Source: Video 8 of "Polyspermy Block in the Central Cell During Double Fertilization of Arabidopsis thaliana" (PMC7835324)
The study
In flowering plants a pollen tube normally delivers two sperm cells between two female gametes, the egg cell and the central cell. The authors film this in dissected ovules (semi-in vivo assay) and test how sperm cells are shared out, either by laser-damaging a female cell or by using pollen that carries extra sperm cells.

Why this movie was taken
It belongs to the extra-sperm experiments. The pollen tube comes from a tetraspore mutant made by CRISPR/Cas9 (tes cri) and brings four sperm cells instead of two; the ovule was not irradiated. Green is HTR10-Clover, in sperm cell nuclei; magenta is tdTomato, here most likely H2B-tdTomato in the nuclei of the female gametophyte. Single panel; each frame is a maximum-intensity projection of seven to nine planes 3 µm apart, one every 5 min. The printed clock runs from -20 to 120 min; 0 min is the last frame before pollen tube discharge. Any arrowheads mark sperm cell nuclei. Scale bar 20 µm.

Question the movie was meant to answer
When one ovule receives four sperm cells at once, where does each sperm cell nucleus go, and when?

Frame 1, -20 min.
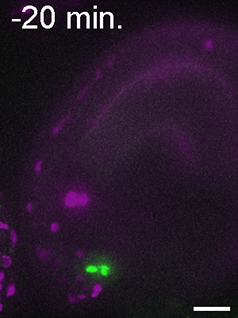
The ovule encloses a female gametophyte whose two gametes, the egg cell and the much larger central cell, lie near the micropyle, the opening through which a pollen tube enters. Normally the tube grows to the synergids flanking the egg and bursts, and a receptive synergid degenerates. This releases two sperm cells at the boundary between the gametes: one fuses with the egg to start the embryo, the other with the central cell to start the endosperm. Here a tes cri tube carries four sperm cells, so the system must share out two extra. The test is whether each female gamete stops at one sperm or accepts more.

Twenty minutes before discharge, the sperm cells are still cargo inside the tube. Their HTR10-Clover nuclei travel as one tight group near the micropylar end, an elongated body beside a lobed clump, so four nuclei cannot be counted separately in this projection. About 40 µm deeper, the brightest H2B-tdTomato signal has two lobes. Two nuclei lying side by side at the micropylar end of the female gametophyte are most likely the two synergid nuclei; the egg and central cell nuclei should lie beyond them and are too weakly labelled to assign. The signals along the ovule margin probably belong to maternal tissue. No sperm nucleus has yet passed the pair.

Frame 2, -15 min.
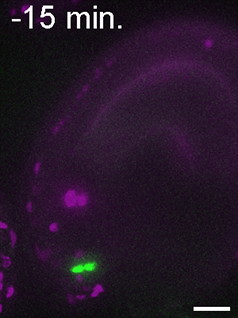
The pollen tube is still carrying its sperm cells as one convoy. In 5 min the HTR10-Clover group advances about 8 µm, or roughly 1.5 µm per minute, and the clump that trailed at its rear draws into line behind the leading nucleus. The cargo now forms a narrow tandem file, as expected inside a tube. In Arabidopsis, sperm cells are linked to each other and to the vegetative nucleus and are transported as a unit behind the growing tip, so this shift probably reflects tube growth plus cytoplasmic transport rather than sperm swimming, since these sperm have no flagella.

The file now lies between two faint H2B-tdTomato nuclei, perhaps integument cells lining the micropyle, so the tube may be threading that passage. Four nuclei still cannot be counted separately. The presumed synergid nuclei stay in place, over 35 µm away, and their two lobes look slightly more distinct, which fits two abutting nuclei but could be a change in orientation.

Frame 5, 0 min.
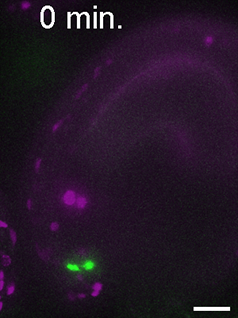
The sperm cells have nearly stopped advancing while still held inside the tube. The leading HTR10-Clover nuclei move only about 3 µm in 15 min, after 8 µm in the previous 5. In other Arabidopsis ovules, pollen tubes slow or pause at the synergids while the two cells exchange signals, with calcium changes in both, before rupture; this stall probably reflects that pause, though the tube tip is unseen.

The convoy loosens into two bodies, their centres separating from roughly 6.5 to 8.5 µm, unevenly. Each probably holds two of the four overlapping nuclei, but the count stays unproven. Both remain bright and compact, with no sign of discharge.

The two-lobed H2B-tdTomato signal now resolves into two round nuclei about 7 µm apart, one larger and brighter than the other. Their side-by-side position at the micropylar end fits the two synergid nuclei. Both are still more than 30 µm from the sperm and neither shows any change yet that would announce synergid breakdown.

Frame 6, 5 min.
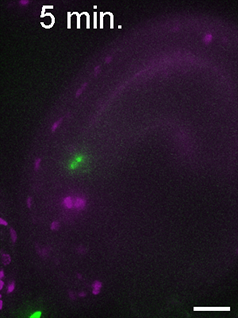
The pollen tube has burst and fired its sperm cells deep into the female gametophyte. In 5 min the HTR10-Clover nuclei jump about 56 µm from the micropylar convoy, at least 11 µm per minute after near-stillness; the true burst was probably faster. Pressure released by tube rupture best explains this, since neither tube growth nor these flagella-less sperm could. The sperm nuclei still travel together, as two or three dimmer bodies in a tight cluster. Four cannot be counted, and nothing shows that any has fused.

One of the paired H2B-tdTomato nuclei responds in the same 5 min. It moves roughly 3 µm toward the micropyle, the pair's brightest area shrinks to less than half, mostly at this nucleus, and a faint H2B-tdTomato haze appears on its micropylar side. Tube burst and collapse of the receptive synergid coincide in flowering plants (PMC11953305), so this is probably the receptive synergid's nucleus contracting and its marker spreading as that cell breaks down, although a jolt in depth could contribute. The sperm landing about 22 µm beyond the pair, about where egg and central cell should meet, also fits two synergid nuclei.

The separate bright HTR10-Clover body outside the micropyle is probably cargo in another tube, although sperm left behind cannot be excluded.

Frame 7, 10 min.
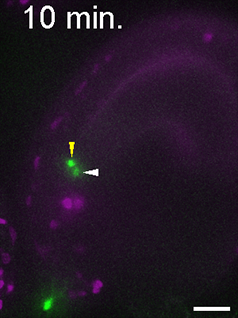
The discharge jet is spent, and the sperm cells have come to rest deep in the female gametophyte, still together. Their HTR10-Clover cluster drifts only about 3 µm back toward the micropyle, after a 56 µm jump, while its axis swings by nearly a right angle. In normal Arabidopsis fertilization, sperm cells stay almost still for several minutes before fusing, probably while their membranes recognise and adhere to the gametes; this looks like that phase. The marked compact bright body and dimmer, diffuse one could each contain two overlapping nuclei. The difference between them could be depth or early chromatin loosening, so it does not show fusion.

The paired H2B-tdTomato nuclei hold position, still nearly 20 µm from the sperm. The one that contracted at discharge stays small, and the haze on its micropylar side persists, so the change was not a passing jolt; its partner remains broad and round, as a persistent synergid's nucleus should.

The second HTR10-Clover cargo lies at least 9 µm nearer the micropyle than 5 min ago, a tube-like pace that supports a second pollen tube over sperm left behind. This ovule may therefore still be attracting tubes after the first discharge.

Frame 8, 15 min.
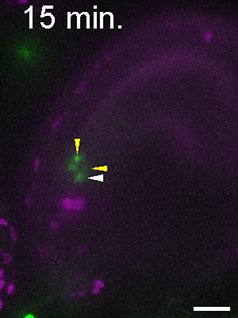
The sperm cells have begun to part company, ending their rest as one cluster. The compact HTR10-Clover body of 10 min is replaced by two dimmer ones, so it probably held overlapping nuclei. The outermost nuclei now lie about 10 µm apart, up from 6 µm, one moving deeper into the ovule and the white-marked one about 3 µm toward the paired H2B-tdTomato nuclei. I can separate three bodies; a fourth nucleus may be overlapping or too faint.

In normal Arabidopsis fertilization, sperm sit still for roughly 7 min, fuse, and are then drawn to the female nuclei by actin. The timing and opposite directions fit newly fused nuclei entering different gametes, but loosening of unfused sperm remains possible. Dimming alone cannot tell, since spreading overlapped nuclei also lowers peak brightness. No sperm has reached the pair, which is unchanged since 10 min.

Outside, a bright HTR10-Clover body now lies about 12 µm farther from the micropyle than the earlier cargo, with only a faint glow near the earlier place. A growing tube does not back up this way, so this may be a different cargo while the first has sunk out of focus; which tube is approaching cannot be said.

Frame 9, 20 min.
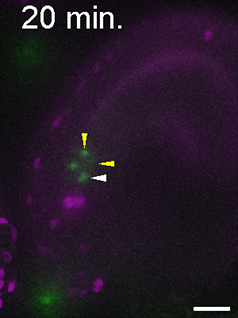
The sperm cells are dispersing, and not equally. The outermost HTR10-Clover nucleus travels about 4 to 5 µm deeper into the ovule, the white-marked one shifts about 2 µm, and the unmarked one holds still relative to the surrounding tissue. The span between the outermost nuclei grows from about 10 to 14 µm. A faint haze beside the second yellow arrowhead may be the fourth nucleus, but it is too weak to track.

A mover at about 1 µm per minute beside a near-stationary neighbour suggests individual transport, perhaps by actin inside a female gamete after fusion, rather than a shared flow. Without membrane markers, fusion remains unproven.

The white-marked nucleus stays about 14 µm from the paired H2B-tdTomato nuclei, and no sperm chromatin has joined them.

Outside, a blurred cargo is seen again about where one lay at 10 min, which fits a first cargo that had briefly left focus and does not show a tube turning back and forth.

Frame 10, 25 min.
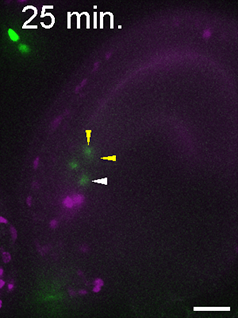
The sperm nuclei are now behaving as individuals, probably because some of them have entered different cells. The white-marked HTR10-Clover nucleus moves about 2 µm toward the paired H2B-tdTomato nuclei, narrowing that gap from about 14 to 10 µm. The outermost yellow-marked nucleus drifts about 2 µm away from the pair and looks more diffuse. Between them, the unmarked nucleus stays still and compact, and the outer span widens to about 16 µm.

Slow, opposite travel past a stationary neighbour fits actin-driven transport inside separate gametes, with the still nucleus perhaps in an unfused sperm. If the pair are synergid nuclei, the egg nucleus should lie just beyond them, between the pair and the landing site, so a sperm nucleus moving toward the pair is probably heading for an egg nucleus that is too weakly labelled to see, while the deeper one is probably in the central cell. The diffuse look could be chromatin loosening or defocus. No contact has occurred, and the fourth nucleus remains too faint to follow.

Well outside the ovule, two bright HTR10-Clover bodies come into focus, probably cargo in another pollen tube.

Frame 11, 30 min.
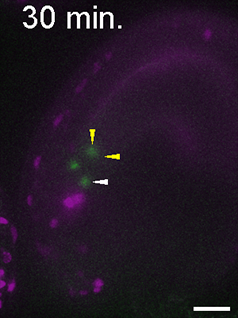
The sperm nuclei keep sorting independently, and the deep, yellow-marked group is now the one travelling. Its diffuse HTR10-Clover signal shifts about 2 µm toward the inside of the ovule, while the compact unmarked nucleus stays nearly still relative to neighbouring tissue. The two yellow arrowheads move along together, and the signal between them is broad enough to hold two overlapping nuclei. Two sperm nuclei carried within one cell, probably the central cell, would explain this, but the second is still too faint for me to resolve. The spread could also be chromatin loosening or defocus.

The white-marked nucleus advances only about 1 µm, leaving it roughly 9 µm from the paired H2B-tdTomato nuclei, so its approach continues weakly at best and remains unproven as directed migration. The pair's two lobes look less distinct, more likely from overlap in projection than from nuclear fusion.

The outside cargoes have left the imaged volume, which says nothing about their fate.

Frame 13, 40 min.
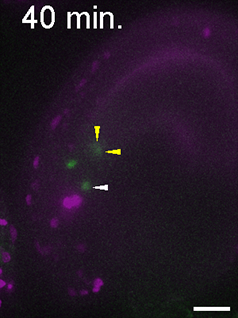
The sperm nuclei are now diverging in state as well as position. The deep yellow-marked HTR10-Clover signal moves about 3 µm further into the ovule and fades into a broad haze, while the unmarked nucleus stays bright, compact and nearly still relative to neighbouring tissue. Shared bleaching cannot explain that contrast. It fits chromatin loosening after one or two nuclei entered the central cell, with the still nucleus probably in an unfused sperm, although sinking out of focus would also dim the deep group. Both yellow arrowheads now point into this one haze, where I still cannot resolve two nuclei, and no clear H2B-tdTomato nucleus lies there to show contact with a female nucleus.

The white-marked nucleus moves steadily about 2 to 3 µm toward the micropyle, stretching the outer span from about 17 to 20 µm. Its path runs partly alongside the paired nuclei, leaving a gap of about 9 µm. Transport inside the egg remains plausible, but its target may not be this pair.

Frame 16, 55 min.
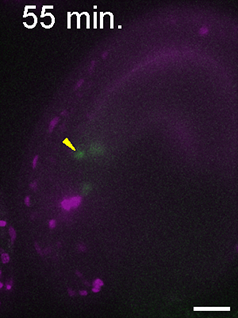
The sperm cell that had been left behind is now sending its nucleus inward, probably because it has just fused, late, with the central cell. The compact HTR10-Clover nucleus, nearly still for over 20 min, barely shifts in the first 5 min, then speeds up to about 0.6 µm per minute. It travels roughly 7 µm toward the deep haze, narrowing that gap from about 16 to 9 µm, while the haze and paired nuclei hold position. Such directed movement past stationary neighbours fits actin-driven transport after entry, although the fusion itself is unseen. By 55 min it is dimmer and less sharp, perhaps from early chromatin loosening or a change in depth.

The earlier white-marked nucleus has stopped migrating and grown fainter and broader beside the pair. It may have reached an egg nucleus whose H2B-tdTomato is too weak to see, with its chromatin now loosening. If the unresolved haze holds two nuclei, the sharing is heading toward three in the central cell and one in the egg.

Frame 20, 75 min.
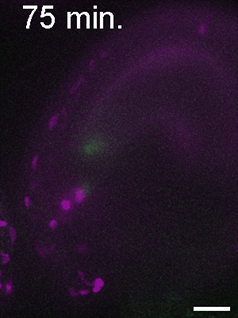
The late sperm nucleus has joined the deep group, the expected outcome if the central cell accepted it too. Its HTR10-Clover signal covers about 6 µm, at roughly half its earlier peak speed, and spreads as it goes; by 75 min it is only a brighter off-centre patch in the shared haze. This fits actin-driven delivery to the central cell nucleus with chromatin loosening, but that nucleus is not clearly visible, so neither arrival nor nuclear fusion is shown, and overlap in depth remains possible.

Near the micropyle, the paired H2B-tdTomato nuclei separate from about 5 to 9 µm, so their earlier merging was only overlap. The one that contracted at discharge stays small, round and still. Its partner elongates and moves about 4 µm toward the fading, stationary sperm nucleus, which it now borders. A persistent synergid's nucleus shifting beside the egg explains this better than an egg nucleus coming to meet the sperm, since female nuclei in Arabidopsis hold still while sperm nuclei travel to them (PMC6491811). Three-to-one sharing remains the best guess.

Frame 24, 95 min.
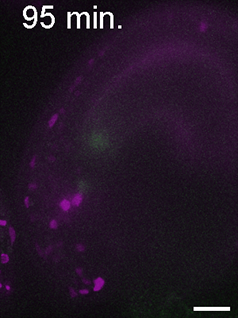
The late sperm nucleus is losing its identity within the deep group, probably as its chromatin loosens inside the central cell. Its off-centre HTR10-Clover patch shifts about 5 to 6 µm toward the inside of the ovule, with the clearest step between 85 and 90 min, and by 95 min only one broad, more even haze remains. Spreading of sperm chromatin through the central cell nucleus would look like this, but that nucleus is still not clearly visible, and overlap or a change in depth could also blend the signals. Three sperm contributions there remain an inference.

Near the micropyle, the elongated H2B-tdTomato nucleus backs away about 3 µm toward its round partner. The faint, rounded sperm nucleus does not follow, and their gap widens from about 5 to 8 µm. A nucleus that approaches and leaves without taking the sperm chromatin along behaves as a neighbour, which fits the persistent synergid. The sperm chromatin probably lies in an egg nucleus too weakly labelled to see.

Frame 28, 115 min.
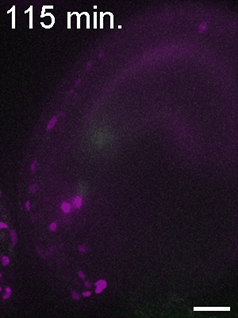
The sperm nuclei have finished sorting, and the chromatin at both destinations now appears to be dispersing further. In the deep group, the single HTR10-Clover haze drifts about 3 µm further into the ovule relative to surrounding tissue. It broadens by about a fifth as its centre dims, without a clear fall in total light, so spreading rather than bleaching explains most of the change. This fits sperm chromatin loosening within the central cell nucleus, although spread in depth could add to it. The micropylar sperm nucleus stays in place as its fainter signal fades a little, as expected if its chromatin is loosening in the egg; here Clover bleaching or HTR10 loss could contribute.

No compact sperm nucleus remains visible, and none moves between the two sites. That supports lasting allocation, probably three to the central cell and one to the egg, but the count of three still rests on one unresolved haze.

The paired H2B-tdTomato nuclei persist about 7 µm apart, and the nearer remains about 8 µm from the sperm nucleus, so they give no sign of taking up sperm chromatin.

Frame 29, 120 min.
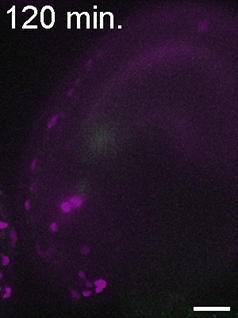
Sperm chromatin seems to keep dispersing at the two sites already reached, with no new transfer between them. The deep HTR10-Clover haze becomes slightly fainter and more even, while the micropylar sperm nucleus is barely above background in the same place. Both fit chromatin loosening in the central cell and egg, with HTR10 loss or bleaching as alternatives. Any drift is too small against such diffuse edges to call transport.

Of the paired H2B-tdTomato nuclei, the one nearer the sperm nucleus broadens, blurs and shifts about 1 µm toward its still-round partner. Movement in depth is likelier than breakdown, which one frame cannot show.

By two hours, the four-sperm delivery has ended in at least two destinations. Three to the central cell and one to the egg remains my best guess, but neither fusion nor the fourth nucleus was resolved.

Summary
A pollen tube carries non-motile sperm cells to the female gametophyte, bursts, and leaves them beside the egg and central cell, which fuse with them and draw their nuclei inward. Here the HTR10-Clover nuclei arrived as one convoy (-20 to -15 min) and nearly stalled by 0 min. By 5 min they had been thrown about 56 µm inward, faster than tube growth allows, so discharge pressure probably drove them. In the same step one of two paired H2B-tdTomato nuclei, most likely the synergid nuclei, contracted abruptly, as expected of a receptive synergid breaking down. The sperm rested together at 10 min, then separated from 15 min. Some signal moved deeper, probably into the central cell, while one nucleus moved toward the micropyle, probably inside the egg, and stopped by 55 min. A third, compact nucleus stayed still until after 40 min, then moved inward and merged with the deep haze by 75 to 95 min. Both remaining signals became diffuse and faint by 120 min. The deep haze widened without a clear loss of total light, which favours chromatin loosening over bleaching, although spread in depth could contribute.

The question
Partly answered. Sperm nuclei reached two lasting sites. One site is deep: a nucleus or pair left the cluster at 15 to 25 min and was diffuse by 40 min, and the late nucleus joined at 55 to 75 min. The other is nearer the micropyle, where a single nucleus settled by about 55 min. My best allocation is three to the central cell and one to the egg, suggesting that the central cell can accept extra sperm. This agrees with earlier tetraspore crosses, in which extra paternal genomes appeared in endosperm but not in embryos (PMC4160995). In a normal two-sperm ovule of this study, too, one nucleus moves deeper and fades while the other stays near the landing site. The movie's legend assigns the arrowheads the other way round, yellow to the egg and white to the central cell; anatomy favours the central cell for the deeper nuclei, and another legend in the study uses yellow for the central cell. At most three bodies were clearly separable. The fourth rests on a faint haze, the second yellow arrowhead, and a deep signal holding roughly 1.5 to 2 times the light of a single nucleus. Membranes, fusion and the recipient nuclei were not clearly visible, so the times describe nuclear movement and apparent arrival, not fusion.

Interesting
One sperm nucleus stayed compact and nearly still until after 40 min, then moved inward. The central cell may remain receptive after accepting earlier sperm. The delay is well supported, the late fusion only moderately. A sperm membrane marker with central cell actin labelling would test it, as would disrupting that actin.

One of the paired H2B-tdTomato nuclei shrank within the 5 min of discharge, with a faint haze appearing on its micropylar side, and one nucleus of the pair shrank at the same step in the study's other four-sperm movie. If it belongs to the receptive synergid, its nucleus contracts at tube rupture yet outlasts it by two hours. The change is clear, the identity likely but unproven. Synergid- and egg-specific nuclear markers plus a viability reporter would resolve it.

Other HTR10-Clover cargo appeared near the micropyle after discharge (5 to 10 min), came and went from focus, and was gone by 30 min, with no second discharge seen. The ovule might have attracted a second tube and then blocked it, but this is weakly supported, because the tubes are unseen and more than one cargo may be involved. Labelled tube cytoplasm and wider, deeper stacks would show their paths.

